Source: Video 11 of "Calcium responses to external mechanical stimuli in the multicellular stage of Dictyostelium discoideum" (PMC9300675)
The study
The authors use genetically encoded calcium sensors to follow cytosolic calcium in the social amoeba Dictyostelium as starved cells aggregate, form mounds and become slugs (migrating multicellular bodies). They also test which calcium pathways operate at the multicellular stage.

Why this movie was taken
It is part of the description of calcium in migrating slugs, whose anterior and posterior are regarded as the prestalk and prespore regions. The cells are wild type for the calcium pathways studied and express GCaMP6s (green, brighter when cytosolic calcium rises). No rod or pipette stimulus is described for this movie. Left panel: differential interference contrast (DIC). Right panel: GCaMP6s fluorescence of the same slug, by epifluorescence microscopy. Images are 20 s apart; the printed clock (min:s) runs from 00:00 to 08:00. Scale bar 100 µm. The frames do not label which end is anterior.

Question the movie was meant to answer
Does cytosolic calcium change in a slug during migration and, if so, when, in which part of the body, and how does this relate to what the slug is doing in the DIC view?

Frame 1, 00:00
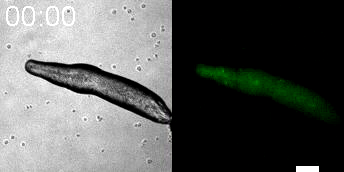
A Dictyostelium slug is a migrating body of many thousands of once-solitary amoebae, held together by adhesion and wrapped in a slime sheath that the cells secrete and leave behind. From other work, prestalk cells fill the front, with a tip that acts as organiser. Prespore cells make up most of the rest, mixed with scattered anterior-like cells. The body advances because its cells crawl in a coordinated way, thought to be guided by relayed cAMP pulses from the tip. cAMP receptor activation can also raise cytosolic calcium, through entry across the plasma membrane and release from stores, and GCaMP6s reports that rise. The movie asks whether calcium stays steady or changes as the slug travels, and whether any change is tied to region or movement.

At the start this slug, roughly 0.7 mm long, is extended and intact. Its slender, rounded end is probably the prestalk tip, and the opposite end, narrowing to a point, probably the rear trailing sheath; displacement will have to confirm this. Cytosolic calcium looks low overall: GCaMP6s is dim along the body, slightly stronger in the front half, with a few brighter spots that may be single cells or small groups with raised calcium. In epifluorescence, thickness and sensor expression also shape this pattern, so only changes over time can establish signalling.

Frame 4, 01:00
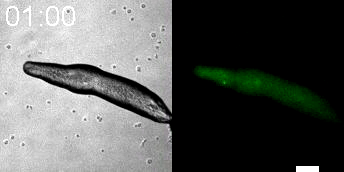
The slug is creeping forward while most of its cells keep cytosolic calcium low and steady. The slender end has advanced by roughly 10 µm in the minute, with a slight sideways swing, which supports the earlier guess that it is the anterior tip. The pointed rear has barely moved, so the body has probably lengthened slightly: front cells crawl ahead while the tail still grips its sheath.

GCaMP6s shows no rise sweeping along the body. What changes is local: in the front quarter, one small spot brightens, while a neighbouring spot near the opposite flank fades. The brightening spot keeps its place relative to the tip, so it is probably one cell or a small group carried along with raised calcium, though cells shifting in depth could also alter brightness. Slow advance is therefore possible without a visible body-wide calcium rise, at least at 20 s sampling.

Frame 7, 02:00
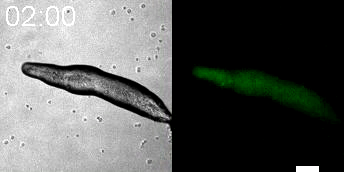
The slug keeps creeping at about the same slow pace, and its cells still show no coordinated calcium rise. The tip gains about 7 µm while the narrow rear stays almost in place. This fits front cells crawling and extending the body before the rear follows, although so small a difference could also be a slight change in posture.

The clearest calcium change is a loss in two separate places. A small mid-body spot, bright since 00:00 and nearly fixed in place while the tip advanced, fades at 01:20 and merges into its surroundings by about 01:40. The flank spot in the front quarter dims within 20 s and loses at least half its contrast by 01:40-02:00, but it stays visible, still about 130 µm behind the tip. Pumps are probably returning calcium to stores or out across the plasma membrane, less completely in the flank cells, although movement out of focus could mimic either decay. At 02:00 a second spot appears just behind the dimmed one. Relay or coincidence could explain it, but nothing spreads into the tissue beyond, and the tip's advance shows no obvious change.

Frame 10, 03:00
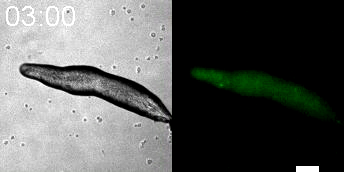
Small groups of cells, or perhaps single cells, are still changing calcium independently at the back of the front quarter, while most of the slug stays low and even. The flank spot, dim but visible at 02:00, brightens again up to 03:00 and keeps riding forward with the tip, as expected of cells carried along in the tissue. The same cells have therefore probably raised calcium a second time before fully recovering. The spot about 35 µm behind them takes another course: it peaks at 02:20, loses about half its contrast by 02:40 and is almost gone by 03:00. Such different timing in close neighbours suggests cell-by-cell calcium entry or release and clearance, rather than one shared regional rise, though depth changes could contribute. The two spots do not form a spreading front.

The tip gains another 8 µm or so, its narrow part dipping slightly, while the rear stays almost in place. Slow front-led extension thus continues without a detectable body-wide calcium rise. Faint specks in the mid-body and tail at 03:00 are too weak to call.

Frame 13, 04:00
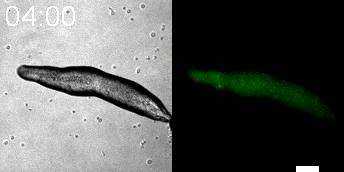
The slug keeps pushing its front forward with cytosolic calcium low and uncoordinated. The tip gains about 10 µm, slightly more than in the previous minute, and continues to dip sideways. The rear taper has thinned a little since the start but is not pulled forward. Front cells are therefore still extending the body ahead of a slow rear, and no GCaMP6s rise crosses the tissue as they do so.

The flank spot at the back of the front quarter remains visible at every time point and moves forward with the tip, about 130 µm behind it. It can be followed from 00:20 to 04:00, dimming around 01:40-02:00 and brightening again, so it outlives its neighbours' flashes. Its cells may be firing repeatedly between samples, or holding calcium high with entry or release offsetting clearance; stressed cells or unusually strong sensor expression are other possibilities. The faint mid-body speck is gone by 03:20 and the tail speck fades by 03:40, so neither shows a lasting response. Tissue beside the flank spot looks slightly brighter at 04:00, but too weakly to call a regional rise.

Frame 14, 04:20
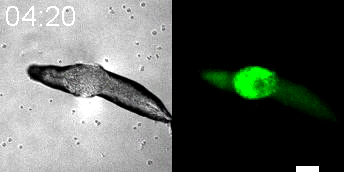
Within 20 s the slug switches from scattered single-spot signals to a massive regional calcium burst. Cells from about a quarter to halfway along the visible body raise GCaMP6s about fourfold or more, and half of the patch saturates. Most of this is probably prespore tissue, with the prestalk border near its front edge: pstA cells hold about the front 10% and pstO cells the band behind (PMC2845816). The tail stays low; front tissue rises by only about a third, which its shorter, broader posture could explain.

In DIC this same region becomes a rounded patch, its dark edges gone and cell texture exposed, with bright zones beside both flanks that look like a liquid meniscus. The body has probably settled or been wetted onto a surface there. The tip pulls back about 45 µm and darkens as if tilted, while the rear stays put. Contact is a plausible trigger, since pressure on single Dictyostelium cells raises calcium through the Piezo channel (PMC7007555), but the burst could also have come first, through contraction; 20 s sampling cannot order them.

An area toward the rear of the patch is dimmer, though already well above its earlier level, so its cells lag or respond less. This uneven rise argues against a purely optical effect. Nothing shows that the earlier flank spot started the burst.

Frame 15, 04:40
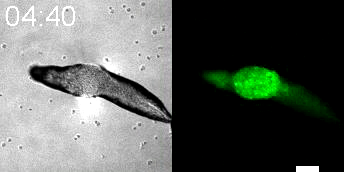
The calcium burst is already subsiding where it was strongest, while cells toward its rear join in. GCaMP6s has dropped out of saturation across the front and one flank of the patch within 20 s, which suggests that pumps are now clearing calcium faster than it enters or leaves stores. The formerly dimmer area toward the rear has brightened further, so its cells were rising late rather than recovering, although a second rise is possible. The remaining signal is grainy, as expected if cells peak and recover at different times.

The strongest signal reaches about 15-20 µm farther rearward, and in DIC the exposed cell texture extends by a similar amount. Beyond it, GCaMP6s roughly doubles in a band reaching some 60 µm behind the earlier edge, where the body's dark outline is still intact. Newly wetted cells could be responding to contact at the patch edge, but the band beyond suggests short-range relay or transmitted strain; scattered light from the patch may add a little. The tip and most of the tail stay low, so the burst has not become body-wide. The tip retracts only about 8 µm more, so the abrupt shortening or tilt has largely ended.

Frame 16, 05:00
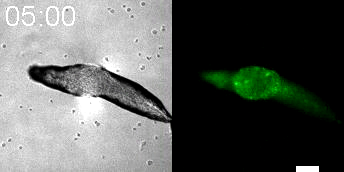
The patch cells are clearing calcium fast, so the burst is a transient: it saturates within 20 s and, about 40 s later, GCaMP6s has lost some two thirds of its rise, though it is still about twice the resting level. In DIC the same region still shows exposed texture and no dark edge. Its presumed contact therefore persists while GCaMP6s falls, which argues against better focus as the main source of the burst. If contact was the trigger, cells respond to its onset rather than its continued presence, probably because channels close or desensitise while pumps restore resting calcium. Single cells under sustained load likewise show a rise that is largely over in 20-25 s (PMC7007555).

Recovery is uneven. The patch centre is dimmest, while bright grains remain along the front and rear margins. A spot at the front margin, already there at 04:40, could be the earlier flank spot, but continuity was lost. The band of tissue behind the patch that responded at 04:40 fades more slowly than the patch and does not extend much farther, so the rearward spread has nearly stopped.

The tip regains about 4 µm, so forward extension may be resuming as calcium subsides.

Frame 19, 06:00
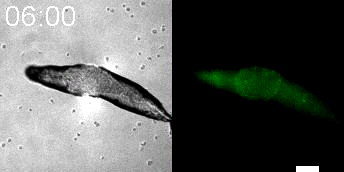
The slug has now largely returned to low calcium and resumed its front-led creep. Patch cells keep clearing calcium: GCaMP6s drops again by 05:20, then falls slowly, nearing the level of the front tissue by 05:40-06:00. Fast then slow decay fits pumps removing the bulk of the calcium while late-responding cells finish, although slow sensor unbinding and some bleaching could contribute. The band behind the patch fades over the same minute.

The front-margin spot fades with the patch, leaving only a weak speck behind it. Spots inside the patch hold their place while the tip moves on, as expected if this part of the body is stuck to a surface. The exposed patch in DIC and its sharp outline in GCaMP6s persist, so continued contact, if that is what it is, still evokes no second burst.

The tip gains roughly 13 µm, somewhat faster than the 7-10 µm per minute before the burst, though a tilted front swinging back could add to this. The rear taper thins slightly, its end staying in place. Forward movement therefore does not need sustained high calcium. In the rear half, one small spot stands out from 05:20 to 06:00 without recruiting neighbours, so isolated single-spot signalling has probably resumed.

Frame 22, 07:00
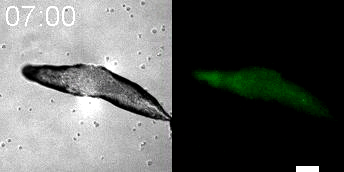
The patch cells finish bringing calcium down, and the slug keeps up a steady front-led creep with no second burst. GCaMP6s in the patch loses its grain and sharp outline, most clearly by 06:40, and by 07:00 it is back at its pre-burst level and blends into the tissue on either side. This probably reflects the last late-responding cells clearing calcium, although a slight loss of focus would also soften the grain. The exposed texture in DIC persists, so whatever altered that surface still does not hold calcium high.

The tip advances about 13 µm in small, even steps, somewhat faster than before the burst. The rear end stays at the same place, but the taper just ahead of it narrows, so rear cells are probably drawing forward and leaving sheath behind. The front quarter is now among the brightest tissue. It stepped up when the body shortened at 04:20 and has since declined slowly, so this is not a new anterior response; a thicker, tilted front or a small lasting calcium rise could explain it. The rear-half spot still stands out at 07:00, weaker at 06:40, and recruits no neighbours: a long-lasting or repeating isolated signal.

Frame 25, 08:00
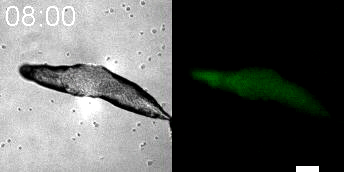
The slug ends the movie as it began, creeping front-first with cytosolic calcium low and no coordinated rise. The tip gains another 12 µm or so, having now recovered most of the roughly 50 µm it lost around the burst. The front margin of the exposed patch keeps its place on the substrate while the tip moves away and the body narrows just ahead of it. This strengthens the idea that the patch is a fixed contact or wetted zone, with cells ahead of it extending the body.

GCaMP6s in the patch stays near the level of its surroundings, so the persisting contact evokes no second burst. The rear-half spot weakens by 07:40 and is lost by 08:00, probably as its cells clear calcium, although a depth change could hide it.

Over eight minutes, steady creep accompanied only isolated signals; the one large regional rise coincided with an abrupt body change. A mechanical trigger fits, but cause and order remain unproven.

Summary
A Dictyostelium slug moves as one body because its cells crawl together inside a secreted sheath. GCaMP6s shows that here they can do so with low cytosolic calcium. From 00:00 to 04:00 the slender end, identified as anterior by its displacement, crept forward about 7-10 µm per minute while the tapered rear stayed put. Only isolated spots, each probably one or a few cells, brightened. Most faded within about a minute; one on the flank, about 130 µm behind the tip, dimmed and brightened again and lasted from 00:20 to 04:00.

Between 04:00 and 04:20, cells about a quarter to halfway along the body raised calcium to sensor saturation. The same region became a rounded, exposed patch in DIC, probably where the body touched a surface or liquid film, and the tip pulled back about 45 µm and seemed to tilt. By 04:40 the response had reached about 60 µm farther rearward. GCaMP6s then fell, steeply until 05:20 and slowly until about 07:00, presumably as pumps cleared calcium. The patch persisted, yet no second burst followed. Creep resumed from about 05:00 at 12-14 µm per minute and continued to 08:00, while the rear taper thinned.

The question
The movie answers partly. Calcium does change in a slug that is migrating: isolated spots appear in the front quarter (00:00-04:00), the mid-body (00:00-01:20) and later the rear half (05:20-07:40), and one large regional burst peaks at 04:20-04:40. The burst occupies the body from about a quarter to halfway back, so probably mostly prespore tissue just behind the prestalk region, while tip and tail stay low. It coincides with the exposed patch and shortening or tilting in DIC, whereas steady creep before and after proceeds without it (03:00, 08:00). A mechanical trigger is therefore likely. Companion slugs of this study support it: a pipette touching the tip or the rear body sets off a burst at that site, and in another unprobed slug the tip bursts as its own dark outline vanishes. Still, 20 s sampling cannot order contact, contraction and calcium here, and this is one slug without region markers.

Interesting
1. The response adapts. Calcium falls although the altered surface persists to 08:00, so cells may sense the onset of contact, through channels that close or desensitise. In the companion pipette movies the burst also mostly fades within about 1-2 min while the pipette stays. Single cells under load show a brief calcium rise that needs Piezo and external calcium (PMC7007555). I am fairly sure of the decay, less of contact. Controlled, sustained and repeated force on slugs, with and without external calcium and in Piezo or IP3-receptor-homologue (IplA) mutants, would test this.

2. The response spreads rearward by about 60 µm in 20 s, beyond the visible patch, then nearly stops. This could mean transmitted strain or short-range relay that dies out. I am moderately sure of the spread, unsure of its cause. Tip and rear can both respond in companion slugs, so regional inability does not simply explain why they stay low here. Subsecond imaging of calcium, contact area and tissue strain would separate the causes.

3. Isolated spots last from under a minute to several minutes, and one brightens twice, without starting a spreading wave. They may mark a distinct cell state, such as anterior-like or stressed cells. Confidence is low. Confocal imaging with a reference fluorophore, cell-type reporters and a death dye would test this.

